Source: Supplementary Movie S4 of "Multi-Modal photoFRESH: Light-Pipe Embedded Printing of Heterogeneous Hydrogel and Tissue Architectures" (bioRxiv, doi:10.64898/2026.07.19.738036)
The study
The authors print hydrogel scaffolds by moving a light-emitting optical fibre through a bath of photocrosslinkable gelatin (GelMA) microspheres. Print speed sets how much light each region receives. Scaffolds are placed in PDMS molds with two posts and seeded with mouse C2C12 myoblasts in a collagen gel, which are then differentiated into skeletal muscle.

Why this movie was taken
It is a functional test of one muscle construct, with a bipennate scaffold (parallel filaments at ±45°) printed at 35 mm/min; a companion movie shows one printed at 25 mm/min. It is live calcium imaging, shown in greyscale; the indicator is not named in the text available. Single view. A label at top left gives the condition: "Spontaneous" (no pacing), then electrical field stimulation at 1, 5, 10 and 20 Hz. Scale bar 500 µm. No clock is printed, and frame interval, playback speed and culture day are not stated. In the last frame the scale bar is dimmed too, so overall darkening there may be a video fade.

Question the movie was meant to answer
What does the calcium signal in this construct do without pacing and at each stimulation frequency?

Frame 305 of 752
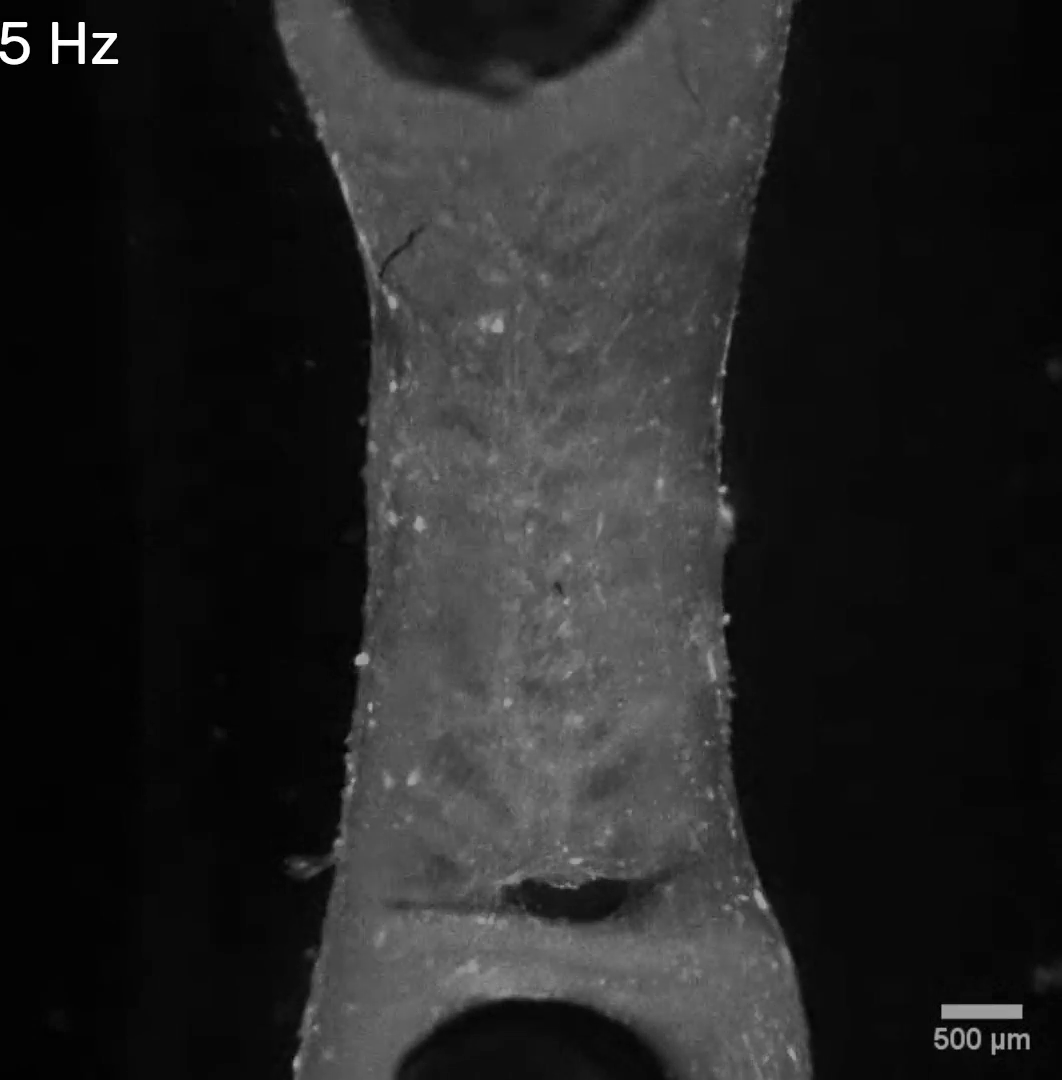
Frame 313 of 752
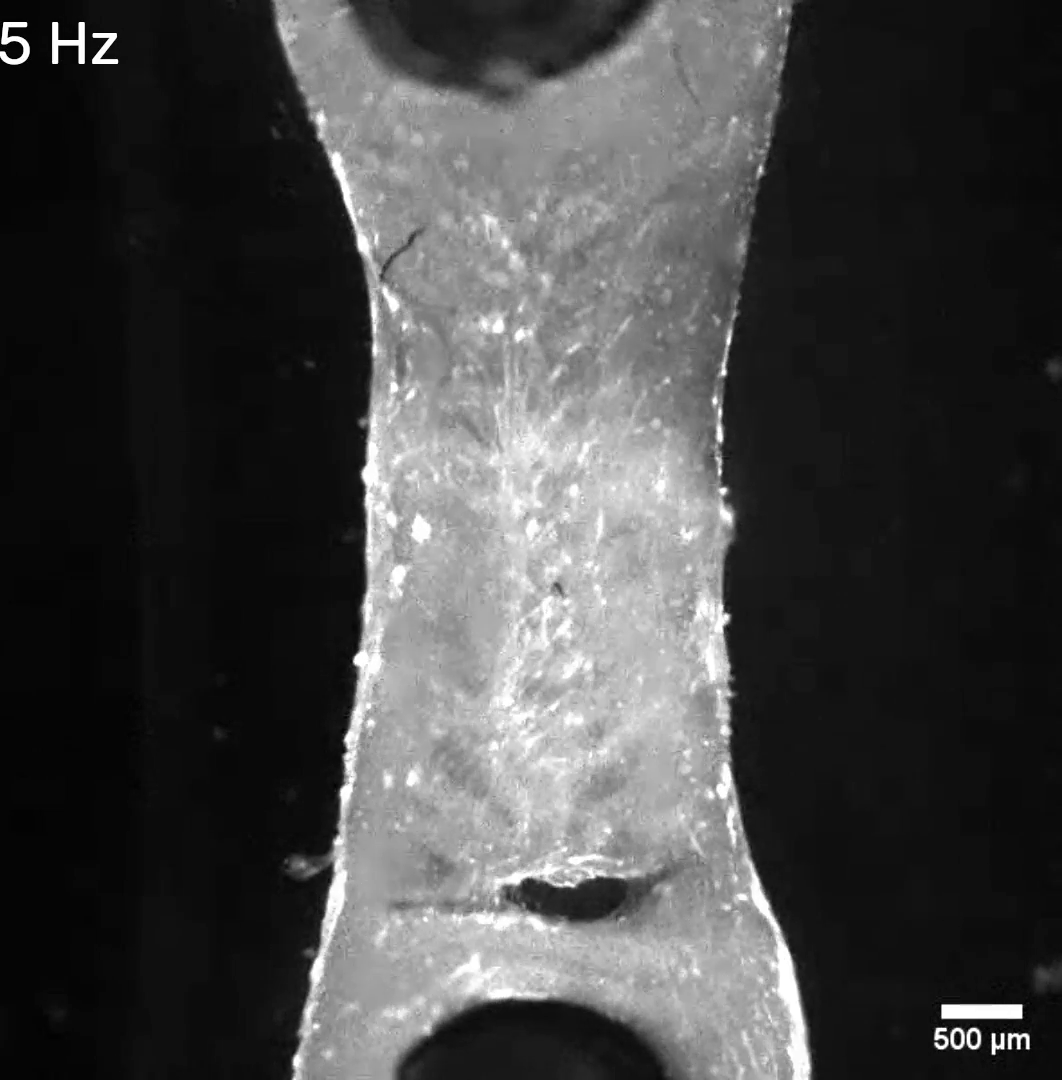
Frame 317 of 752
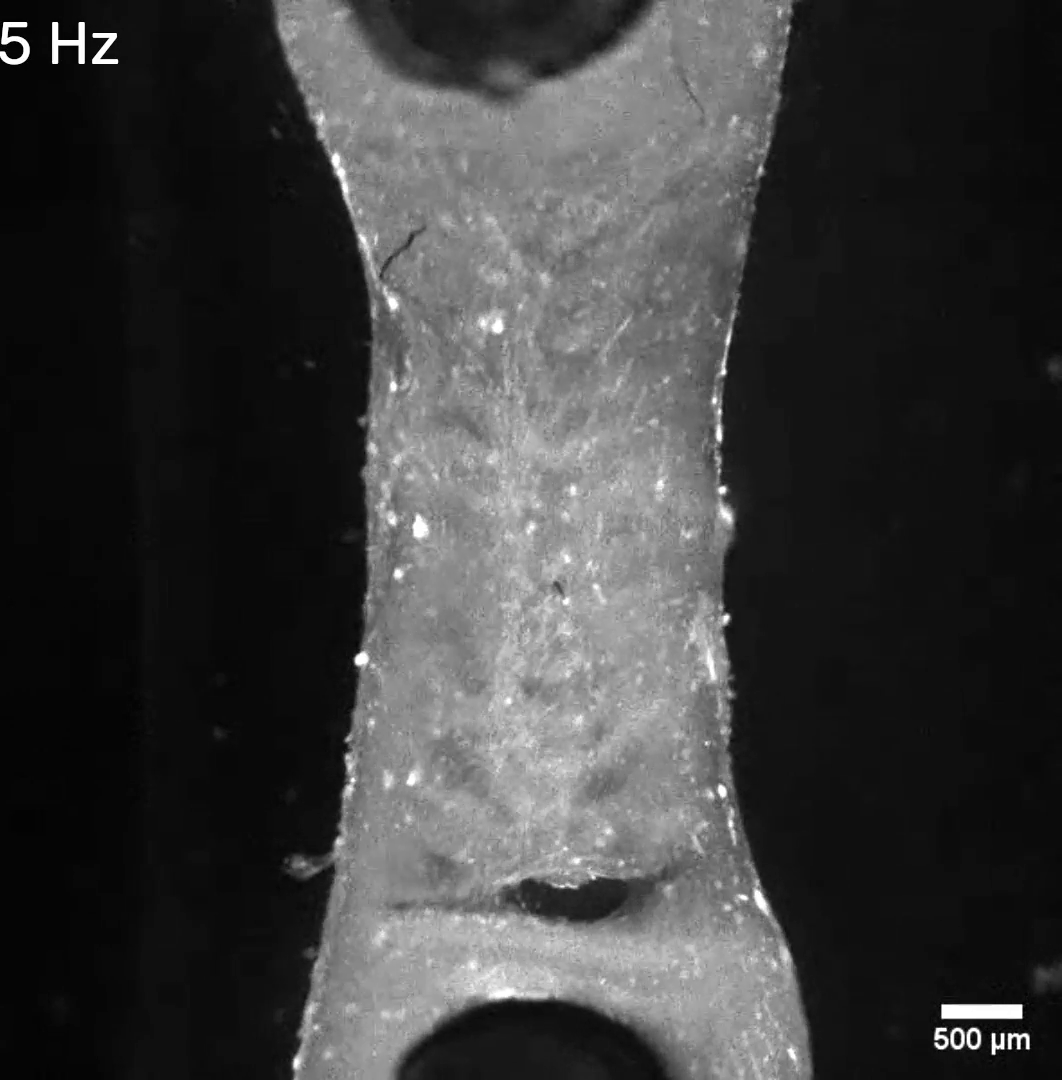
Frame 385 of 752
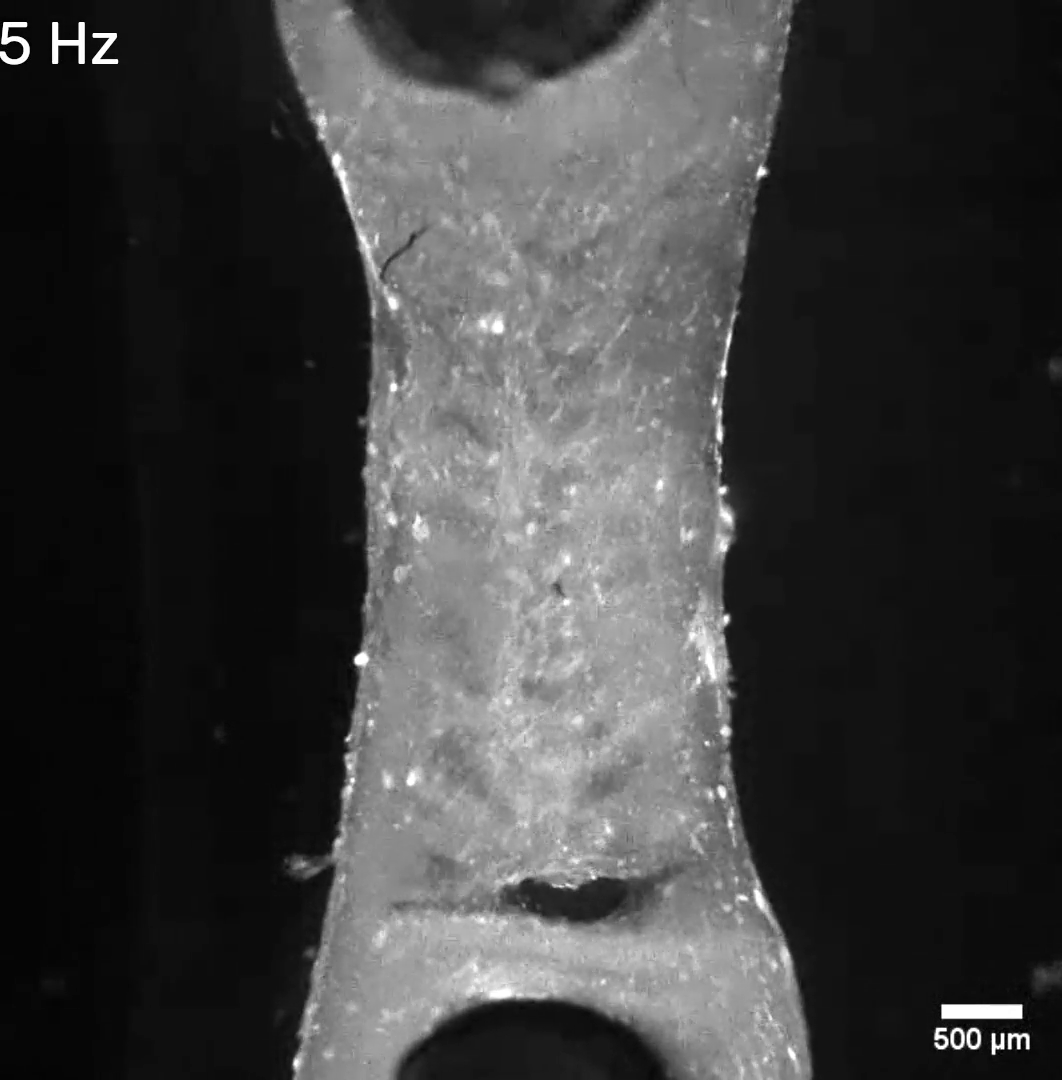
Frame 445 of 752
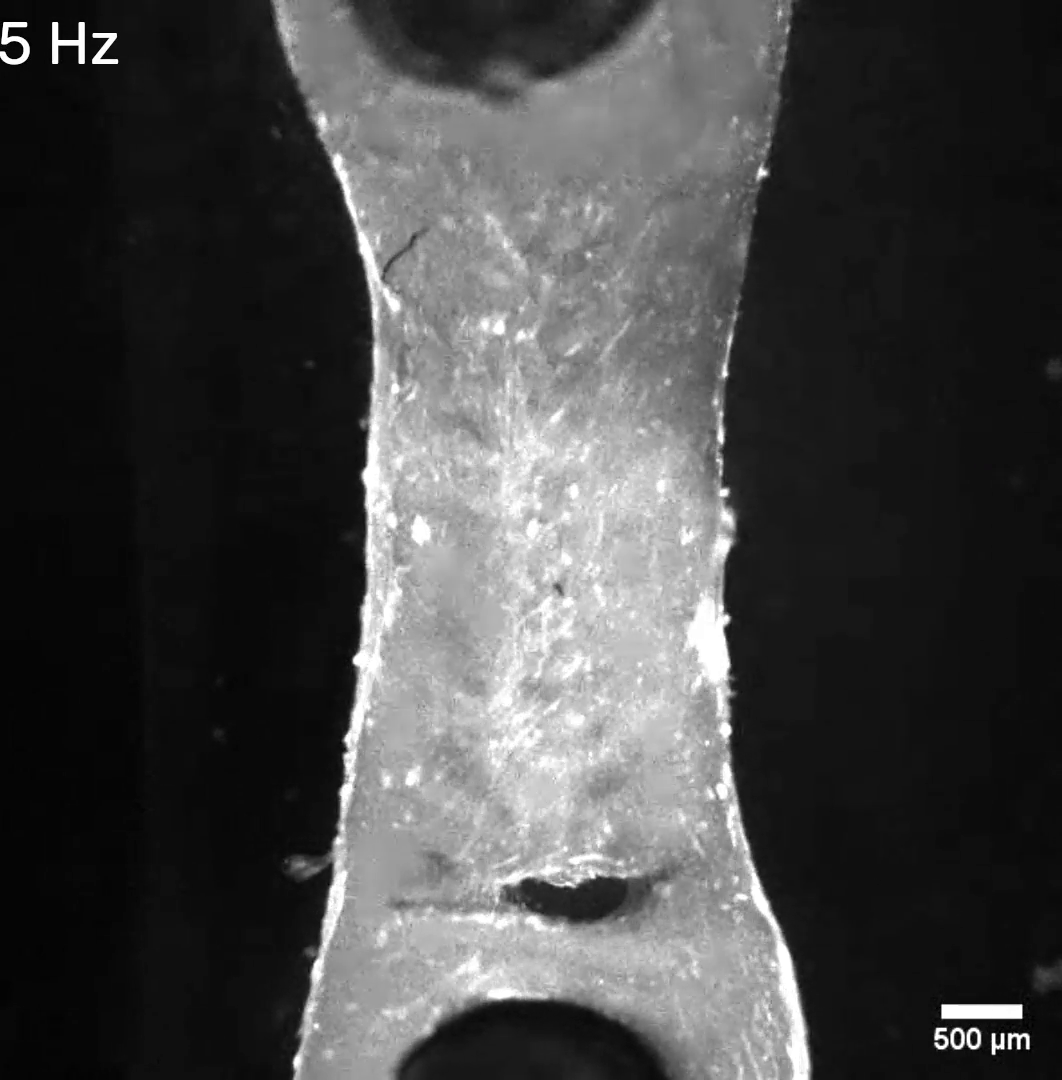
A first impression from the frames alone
An edge body brightens clip by clip to a saturated state and shifts along the edge against the surrounding tissue. Seen: a dull bump in the unpaced and 1 Hz clips becomes bright at 5 Hz. At 10 Hz it is a clipped blob with a halo, and at 20 Hz it has a short tail pointing into the bath. In the kymograph its band jumps toward the lower post between the 5 and 10 Hz clips, by very roughly 100-200 µm, and again by several tens of µm before 20 Hz. A neighbouring bright spot on the same edge barely moves, and the tissue around the gap moves the opposite way. In the 5 Hz kymograph a pulsing flank grows just below it, near where the body sits in the next clip. Inference: a myotube or cell cluster at the edge may be losing calcium control, hypercontracting and partly detaching, so that its calcium stays high instead of following pulses. Clipping could hide pulses. Loose dye-laden debris or a cell ball dragged along the edge could look similar. The earlier notes do not describe it.

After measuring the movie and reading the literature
One muscle-edge structure brightens and balls up during pacing
In one lab-grown muscle, one roughly 0.2 mm structure on the free edge lit up from a single point during 5 Hz pacing and was a very bright compact ball in the next clip, as a muscle cell or small bundle might if it lost calcium control and over-contracted, although what it is was not tested.

No test in this file can show what the body is, whether its membrane broke or what triggered it, and there is one event in one of two calcium constructs. Two tests I ran came out against an earlier, bolder reading: the ball's fading is ordinary, and pulses at the site do not prove the body itself pulses.

What is seen is still clear. On the right free edge of the softer bipennate construct sits a dull bump. In the 5 Hz clip, with display constant, a point of light appears at its lower end near frame 345 and spreads for about three seconds. Its level between pulses rises 1.61-fold while the upper part of the bump, the edge below, the patch and the whole tissue stay within 1%. The pulse swing there stays constant and close to that of the neighbouring tissue, so the new light is a standing one. This fits the first reader's 'stays high', without showing that the body ignores pulses.

When the 10 Hz clip opens, the upper part is gone and one saturated ball lies 35 µm from the lower focus, 210 µm from the upper one. The apparent jump is mostly a change in which part is bright. A further ~70 µm shift precedes 20 Hz. Nearby tissue moved 1-5 pixels, the opposite way.

The companion S3 movie shows no such event in the 5 Hz clip, and the scan would have seen one: the same gain implanted at its edges was found in 40 of 40 trials, at quarter size in 2 of 40. In S4 the scan also lists smaller sites, above all at 1 Hz, so growth as such is not unique.

Inference: a myotube or small bundle that lost calcium control at one point and hypercontracted into a ball, about 55%. Two separate cells, sliding debris or a rolling cell ball remain possible because the gap between clips is missing. Rupture with dye loss drops to about 15%: bath brightening is strongest beside the ball at 10 Hz, but at 20 Hz it is matched above it.

The nearest opened paper shows toxin-treated C2C12 myotubes contracting from one point and then retracting lengthwise (PMC10499977). What would be new is such an event during pacing of a printed muscle, as a single candidate case. The source paper says only that constructs could be stimulated to contract; Figs 3, 4 and S6 do not show the event. Stimulus settings (80 V, 20 ms) make injury plausible but do not separate contraction from electroporation.

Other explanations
1) Display contrast per clip: real between clips, but cannot give a x1.61 rise inside one clip with tissue at x0.99. Rejected as the main cause.
2) Tissue movement: 1-5 px, the other way; frame jitter at most 0.5 px. Rejected.
3) Two different cells, the upper one lost between clips and the lower one brightening where it lies: ~20%. Fits the 35 µm gap; no retraction needed.
4) Debris or a dye-laden particle sliding on the edge: ~13%. For: transitions unseen and pulsing not diagnostic. Against: the focus grows in place from a point.
5) A rolling or refocusing cell ball: ~10%. Neighbouring spots keep their sharpness.
Contraction and electroporation by the field are alternative triggers of the best reading and cannot be separated here.

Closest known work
Nearest: PMC10499977 (opened, passages). C2C12 myotubes given snake myotoxins hypercontract from one point, then retract lengthwise. Same: cell line, point origin. Differs: toxin, flat culture, bright field. Left as new: a candidate single case during pacing in a printed 3D muscle with a calcium dye; retraction was not seen.
PMC8484475 (opened, passages): rat heart cells, toxin, calcium rise, membrane disruption and hypercontraction blocked by a myosin inhibitor; other cell and trigger.
PMC3534077 (opened, passages): paced C2C12, no LDH rise after 1 h at 50 V, 1 Hz, 3 ms; some cells damaged and floating at 24 h. Pacing damage in C2C12, over hours.
PMC13394671 (opened, passages): stimulation settings; no match for detach, hypercontract, damage or rupture.
PMC8572722 (opened, passages): caffeine 'hypercontraction', bulk calcium only.
PMC11464147 (not opened): stimulated human 3D muscle.

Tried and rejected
Dye leakage: withdrawn as a finding. Fading is ordinary (41 of 56 and 20 of 45 bright objects lose more area). Bath beside the ball rises +6.2 at 10 Hz (controls +3.4 to +3.9), but +6.5 at 20 Hz against +6.2 in the strip above and +3.0 below. The upper bath brightens widely.
Pulsing as proof of living, excitable tissue: withdrawn.
Uniqueness: narrowed. At 5 Hz in S4 this is the larger of 2 growth sites (396 px and 77 px). At 1 Hz the scan lists 6 smaller sites (up to 288 px, x1.77), not followed up, and at 10-20 Hz its hits include post, bath and compression patches. The clip-to-clip scan finds 1 site at 1 to 5 Hz (this one, gain 1.91), 1 other at 5 to 10 Hz, and misses the ball there because the focus is already bright.
Display scaling, drift and fades: rejected as causes.

